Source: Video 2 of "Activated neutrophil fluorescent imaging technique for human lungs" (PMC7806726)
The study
The authors made a fluorescein-based probe (NAP), quenched at rest and designed to report neutrophil activation (uptake, phagosome pH and neutrophil elastase activity). They tested it on isolated cells, then in the lungs of healthy volunteers, patients with bronchiectasis and ventilated intensive care patients.

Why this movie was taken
It is one of two example optical endomicroscopy sequences from the clinical study, cited where video scoring is described, next to the bronchiectasis data. The file gives no participant, and does not say whether it was recorded before or after NAP; both are unsure. A fibre (1.4 mm tip) passed through a bronchoscope images the distal lung of a living person in a single circular field. Excitation is 488 nm. There is one channel, greyscale falsely coloured green to white (brighter is whiter); it can contain NAP fluorescence, if given, and natural green autofluorescence, including that of lung connective tissue. Acquired at 12 frames per second; no clock is printed. Scale bar 50 µm.

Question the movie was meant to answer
What fluorescent structures are visible in the distal lung, and is any punctate, cell-like signal distinguishable from the background?

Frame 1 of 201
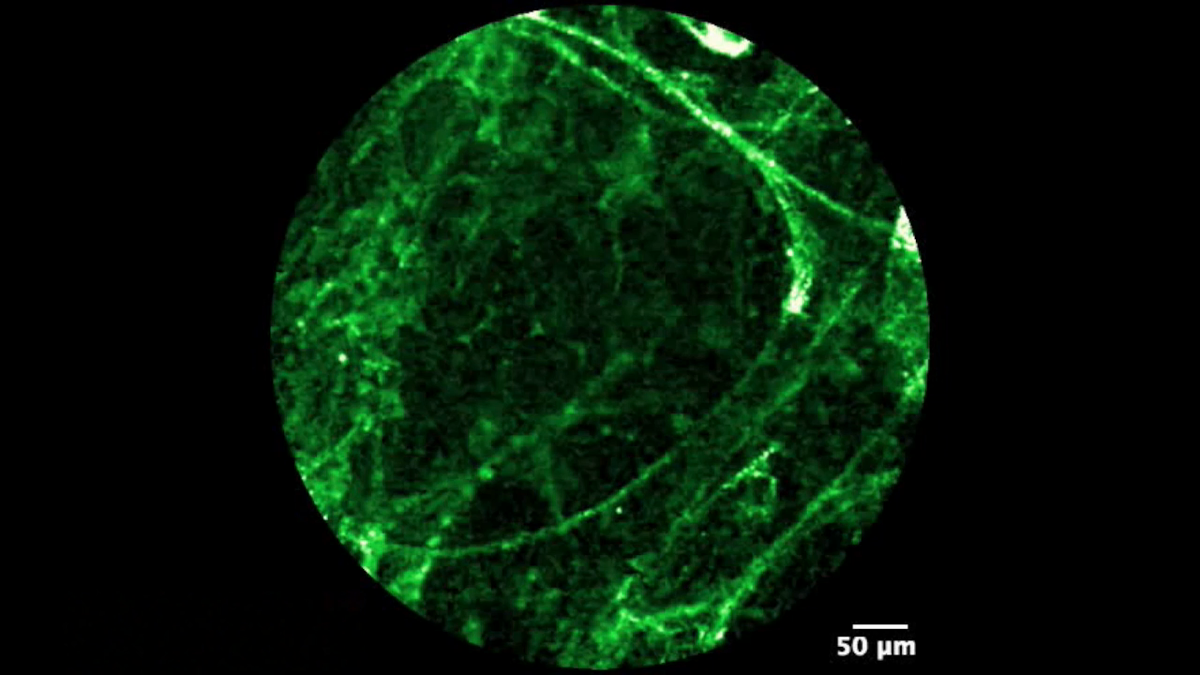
The distal lung is a foam of air sacs held open by elastin and collagen. Elastic fibres thicken into rings around the mouths of alveoli and alveolar ducts, stretching on inspiration and recoiling on expiration, while thin capillary-filled walls exchange gas. Elastin fluoresces naturally under 488 nm light, so this scaffold can be seen without any probe. Macrophages patrol the airspaces, and neutrophils enter from the capillaries during infection or inflammation. NAP, if it was given here, should brighten once activated neutrophils take it up and expose it to phagosomal pH changes and elastase.

At this moment the scaffold dominates. Long fibres merge and split, and one arcs around a dark space roughly 350 µm across, probably an airspace framed by its entrance ring and large for a single human alveolus. Beside it lies a diffuse, mottled meshwork, perhaps alveolar wall seen face-on or compressed by the fibre tip, or fluid or cellular material. A few compact spots, about 5–8 µm wide, stand out, one in the meshwork and one near the arc. They could be neutrophils, macrophages or debris, or fibres seen end-on; brightness alone cannot separate probe from autofluorescence. The much larger saturated patches at the margin are too big to be single neutrophils and may be dense connective tissue.

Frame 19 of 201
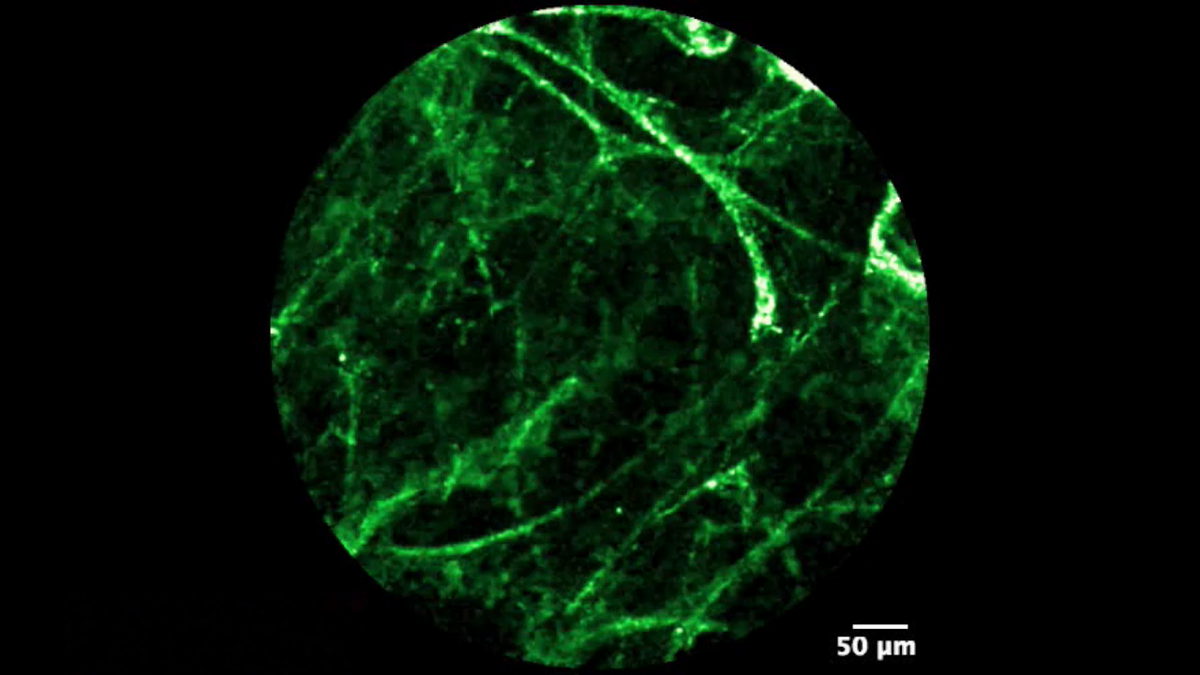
The elastic scaffold slides and deforms against the fibre tip over about 0.75 s (each image is shown twice, taking twelve new images a second), slowly at first and then faster. The forked bundle and the meshwork across the dark space both shift roughly 30–35 µm in nearly the same direction, and fibres toward the opposite margin about 20 µm, so the tissue is carried largely as a sheet with some strain or tilt. The lower arc hardly shifts sideways, but sliding along its own length would not show. Breathing, heartbeat or a shift of the fibre could each do this. The mottled meshwork gives way to separate strands, and an oblique band sharpens across the dark space, probably as new tissue enters the thin optical section. The supposed single 350 µm airspace may therefore be several overlapping ones.

The saturated marginal patches open into thick curved bands around dark interiors, which fits dense elastin framing an airspace mouth or a small vessel better than clustered cells.

One correction: the two sharpest spots stayed fixed in the field while the tissue moved, so they are probably on the fibre, not neutrophils. No other punctum yet stands out convincingly as a cell.

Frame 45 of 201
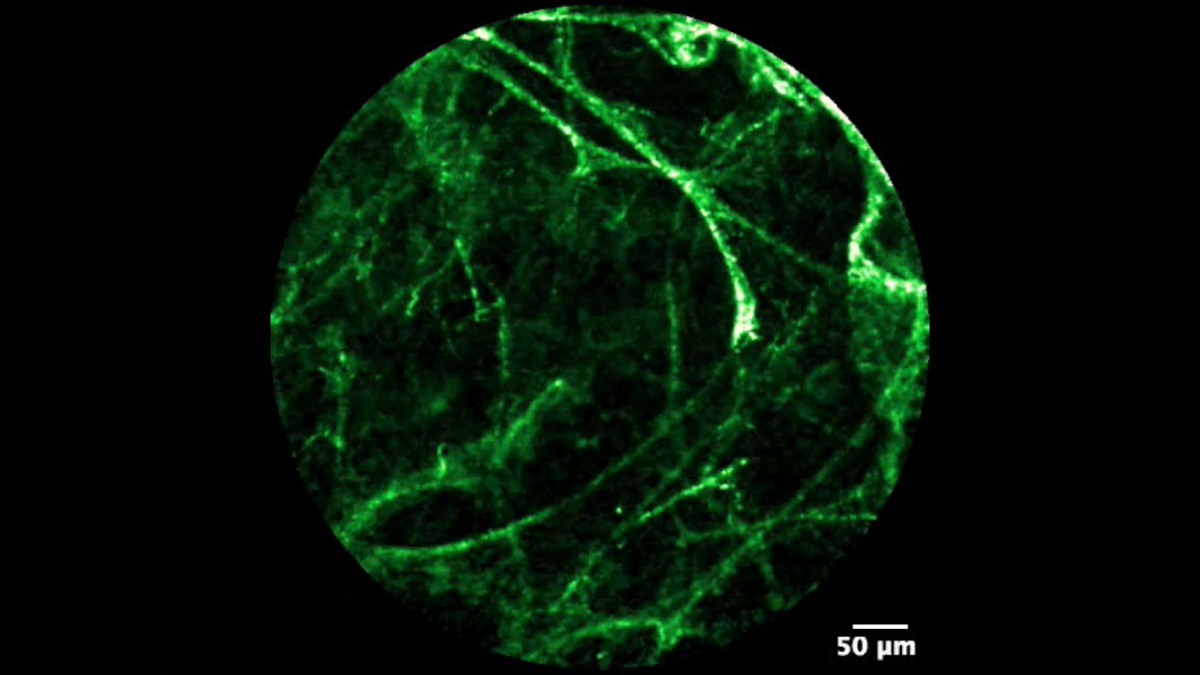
The elastic scaffold keeps drifting, but now more slowly and not quite as one sheet. The flared end of the forked bundle moves about 20 µm in 1.1 s, with most of that in the first half, and the bright marginal band moves nearly as far, while fibres below the dark space move only about 3–8 µm, so the tissue is also straining slightly. The slowing would fit the end of a breath phase, or the tissue settling against the fibre tip, but one slide cannot separate these.

The bands at the margin now join into a continuous scalloped rim around a neighbouring dark space, supporting an airspace framed by elastin. Nearby, the lower arc and the band above it close into an ellipse about 120 by 60 µm, probably another airspace mouth or a gap between fibres. A thin strand lengthens across the large dark space, likely as it tilts into the optical section, which strengthens the case for overlapping airspaces.

One sharp spot still does not move with the tissue. Other bright beads lie along fibres, so no neutrophil is identifiable.

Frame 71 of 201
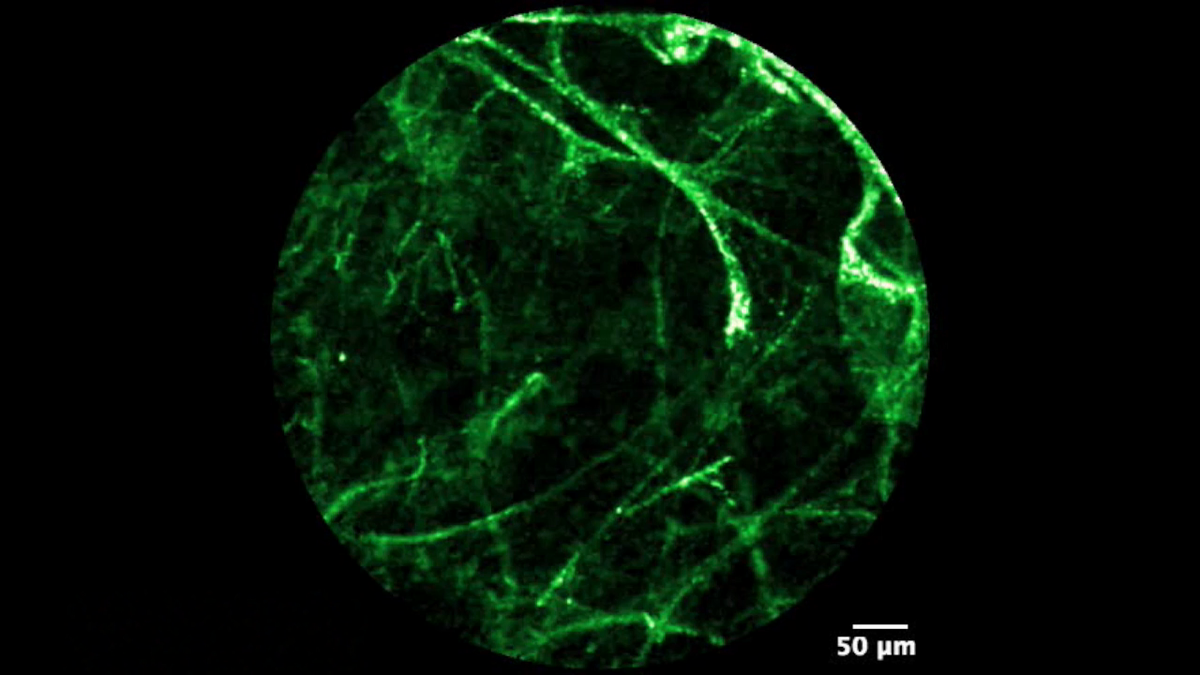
The elastic scaffold first creeps, pauses and then slides faster over the last quarter second or so. A short rod-like fibre travels about 20 µm in total, while the flared bundle end moves only about 5 µm, so strain is now greatest on the rod's side of the large dark space. The brief pause could reflect a heartbeat superimposed on breathing or slipping contact with the fibre tip.

As the tissue slides, the hazy upper border of the 120 by 60 µm ellipse breaks up, leaving a hooked strand and the separate rod. Those elastic fibres probably lie at different depths, so the ellipse now looks more like a gap between crossing fibres than an airspace mouth.

A compact spot about 6 µm wide, close to neutrophil size, now stands alone. Yet it was already there against a strand and held its place while that strand slid away, so it probably belongs to the optical fibre. No neutrophil is identifiable.

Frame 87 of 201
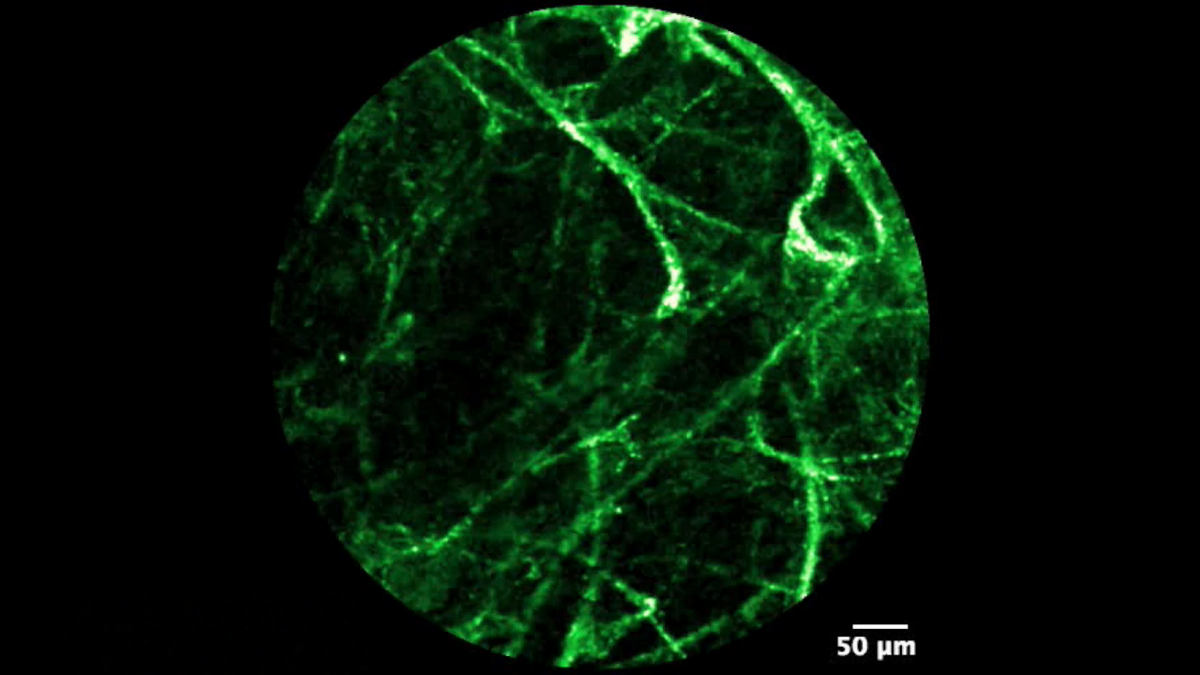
The lung tissue rests for about a quarter second, then is dragged past the fibre tip at increasing speed for about 0.4 s. The flared elastin bundle travels about 65 µm, more than half of it in the last sixth of a second, while the rod-like fibre across the large dark space travels about 130 µm and blurs. The space between them widens by roughly 50 µm, so either the wall there is stretching or the two fibres lie at different depths and slide separately; the blurring favours some depth change. This stop-start motion fits a heartbeat, a breath or contact that sticks and slips.

The slide brings the hooked marginal band inward, revealing a closed elastin loop about 70 by 90 µm, plausibly an airspace mouth or small vessel. The hazy sheet beside it gives way to an oblique fibre, and a branching fibre junction enters from the margin.

The 6 µm spot still has not moved, and a second spot stays put as a fibre slides off it, so both probably sit on the optical fibre. Brighter beads travel with the scaffold; no neutrophil is identifiable.

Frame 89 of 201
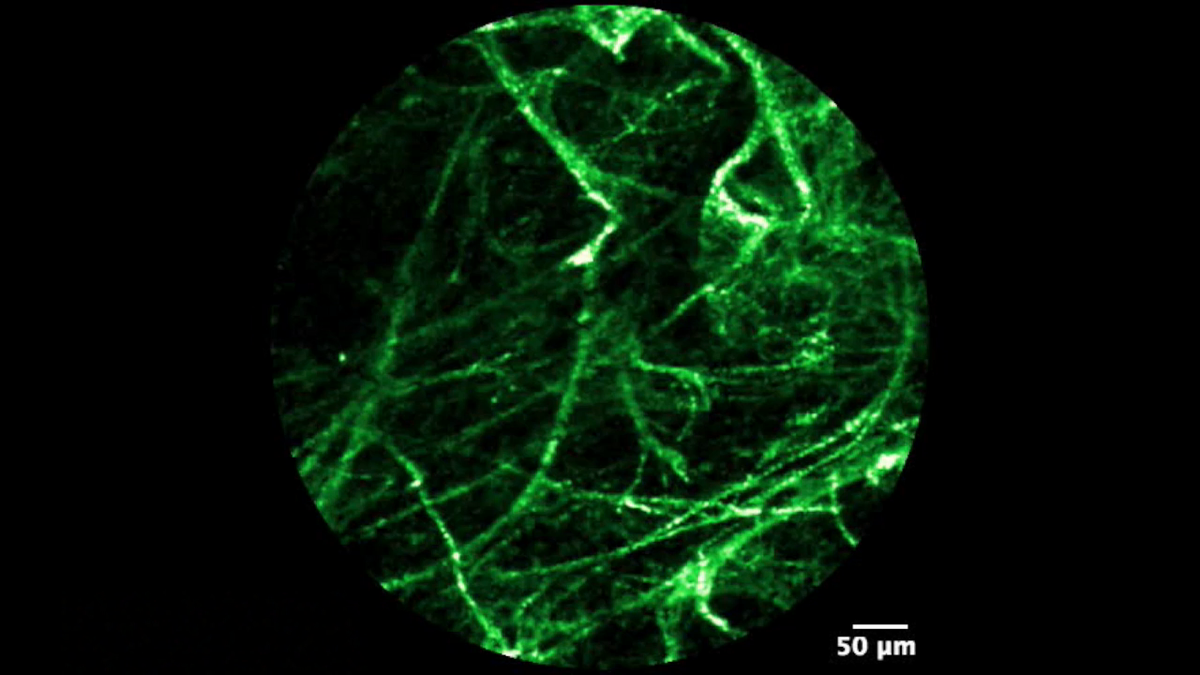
The elastic scaffold lurches past the fibre tip: the flared bundle end and the closed loop travel about 90 and 75 µm between two successive images, about a twelfth of a second, or roughly 1 mm/s. The motion is passive, probably a contact slip or a heartbeat or breath shifting the lung.

The bundle shaft moves only about half as far as its end, and its gentle curve becomes a sharp elbow. This fits a slack fibre folding as its tension drops or the tip pushes on it, though a change of viewing depth or motion during the exposure could exaggerate the bend; a neighbouring strand at the same level stays straight. The loop keeps its shape, as expected of a stiffer airspace mouth or vessel wall.

Long, nearly parallel fibres and a broad curved bundle now fill the rest of the view, probably a different depth or neighbouring duct or septal wall.

A granular knot about 35 µm wide comes inward below the loop. It could be coiled elastin or a cell clump; no single neutrophil is resolved. The 6 µm spot stays fixed, as an optical-fibre artefact should.

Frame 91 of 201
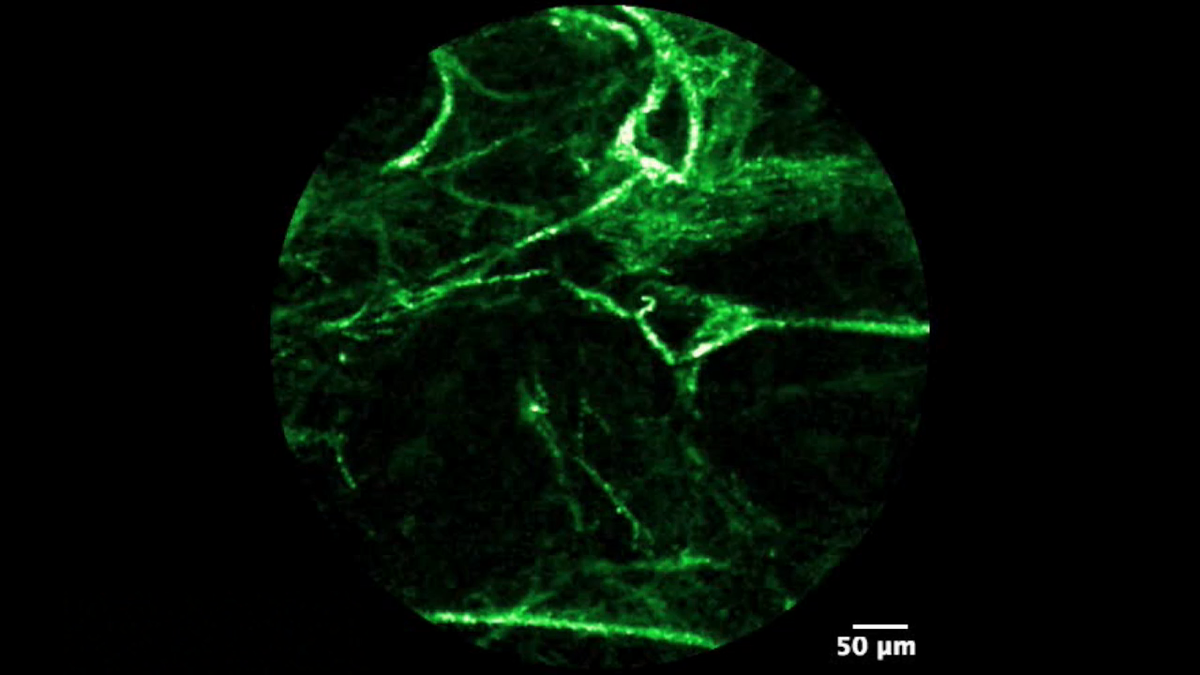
The lung makes another abrupt passive slip past the fibre tip, again between two successive images, about a twelfth of a second apart. The closed loop travels about 90–115 µm and narrows slightly but stays closed, as a reinforced airspace mouth or vessel wall should. What looks like the flared bundle travels nearly twice as far, and its elbow opens into a smooth curve, suggesting that the fold was reversible bending of a pliant fibre.

The strand leaving the loop now runs nearly straight for over 200 µm, and the hazy sheet below shows aligned streaks. Tension probably draws these fibres taut, although a new viewing depth could also reveal more of them.

Dark spaces replace most of the parallel fibres, while a roughly 100 µm triangular junction appears, probably where septa or supporting fibres meet. Its tiny bright hook resembles a curled fibre end. A compact bright patch about 10 µm wide lies on another strand; it could be a cell or a fibre turning through the section, so it cannot be called a neutrophil. The granular knot is no longer identifiable, and the fixed spot remains.

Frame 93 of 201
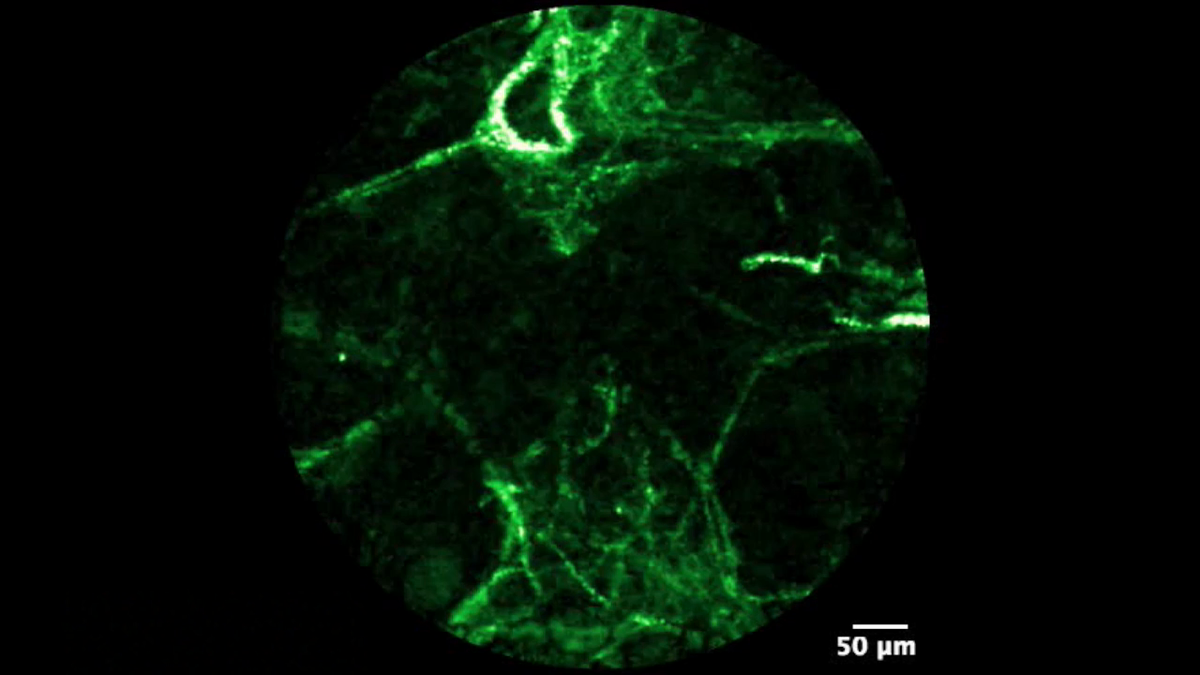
The lung scaffold slips again between two successive images, about a twelfth of a second apart, but now its parts separate. The closed loop travels about 120 µm while two fine fibres, probably the beaded strand and its neighbour, move about 75 µm away from it. The dark space between them widens, so the wall is stretching or layers are sliding at different depths. A short rod with a small hook may be a remnant of the triangular junction; if so, it moved opposite to the loop.

The loop remains closed, but its smooth wall now kinks and its kinked wall smooths. This weakens my stiff-wall reading: the rim may bend, or a new depth may be showing. The hazy sheet converges to a point, as a membrane under traction would.

Thin strands now frame an airspace roughly 200 µm tall, alveolus-sized, beside a fine fibrous meshwork. The earlier 10 µm patch appears drawn out along its fibre, favouring a fibre over a cell. Two small spots remain fixed while tissue moves, so no neutrophil is identifiable.

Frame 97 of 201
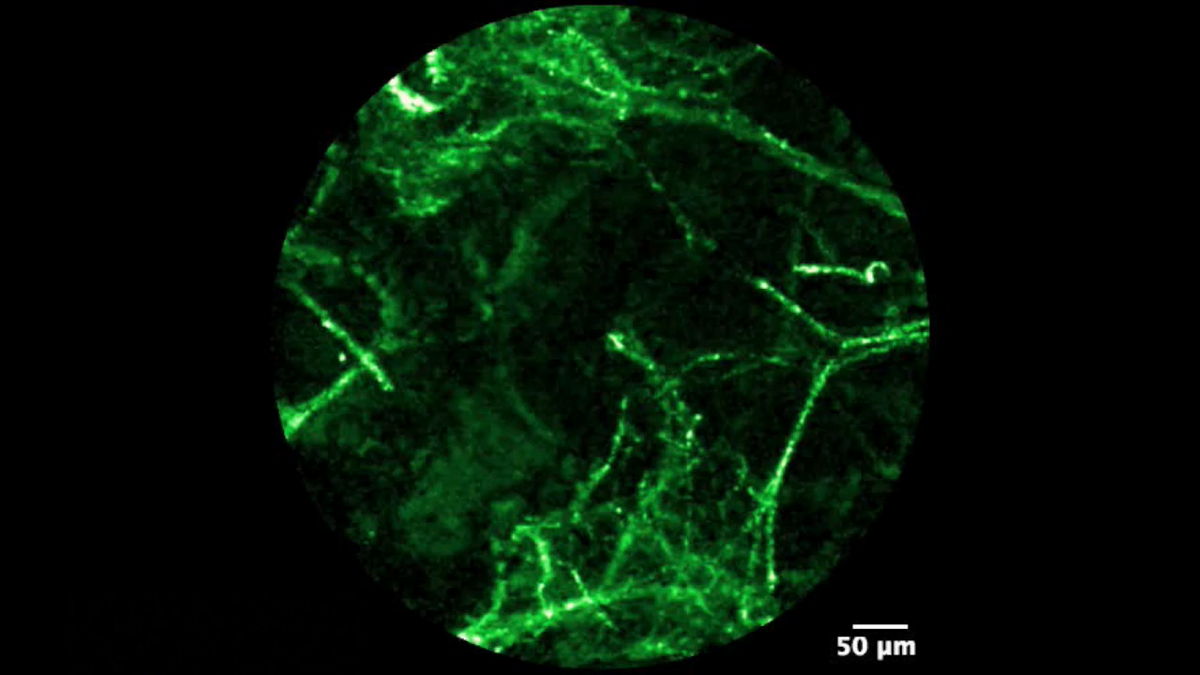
The lung scaffold spreads apart over about a sixth of a second, with the larger displacement in the second half. The bright loop travels about 110 µm one way, while the hooked rod moves about 45 µm and a branching wall about 65 µm the opposite way. Carrying the tissue whole could not do this; the wall is stretching, or layers at different depths are sliding separately. Inflation or the tip pressing the septa apart could drive either.

The loop's rim opens midway, before it reaches the field edge, so my "closed" reading held only for the earlier sections. Behind it, the pointed membrane spreads into a streaked sheet, while the branching wall sharpens into a Y, probably where septa meet. A fibre that had run continuously now ends abruptly; it probably left the optical section, though a break cannot be excluded. A faint hazy patch also spreads to over 100 µm wide within the dark space, perhaps fluid or wall coming into section.

The rod's kinked tip now shows a curl about 20 µm wide, as a slack elastin end might. It moves with the rod, so it is unlikely to be a neutrophil. The fixed spot persists, and no neutrophil is identifiable.

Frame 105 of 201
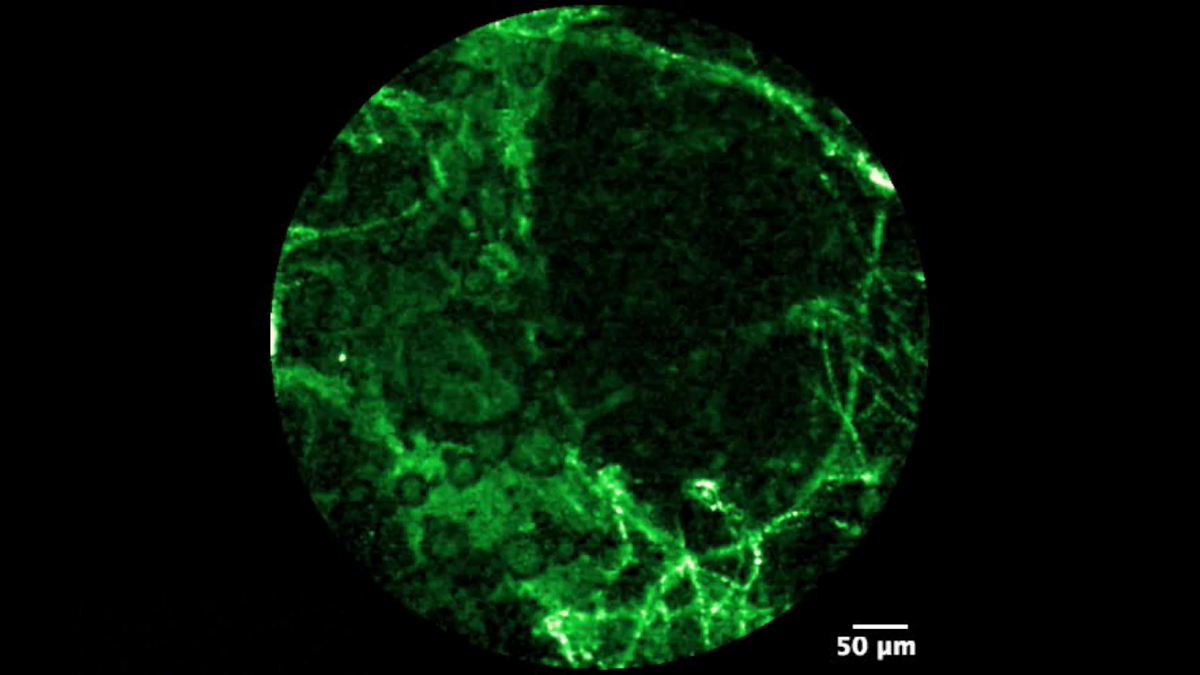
The lung walls draw apart in a rapid, continuous slide over about a third of a second, leaving a dark airspace roughly 300 by 380 µm. The knob-ended strand retreats about 160 µm while the bordering fibre band shifts the opposite way and the Y-shaped septum slides out of view. Inflation or tip pressure could spread the walls, but changing optical depth could also produce much of this opening. The bright loop slips out at the field edge, so whether its rim closes again cannot be seen. Two crossed fibres below it sharpen into one thick bent band, probably wall elastin turning into the section, before leaving too.

Beside the airspace, hazy material spreads into view, holding rounded profiles mostly 25–45 µm wide and one about 100 µm. Many are filled nearly as brightly as the haze and edged by a dark ring. Fluid-filled airspaces holding air bubbles have been seen this way in ventilated patients (PMC13294411), so bubbles or droplets fit the larger ones; smaller ones could be alveolar macrophages. They are too large for single neutrophils.

The knob resolves into a 15–20 µm cluster of bright grains. It could be a granular cell, but it travels with its strand and changes between ring and cluster, favouring a coiled elastic fibre. The fixed spot remains; no neutrophil is identifiable.

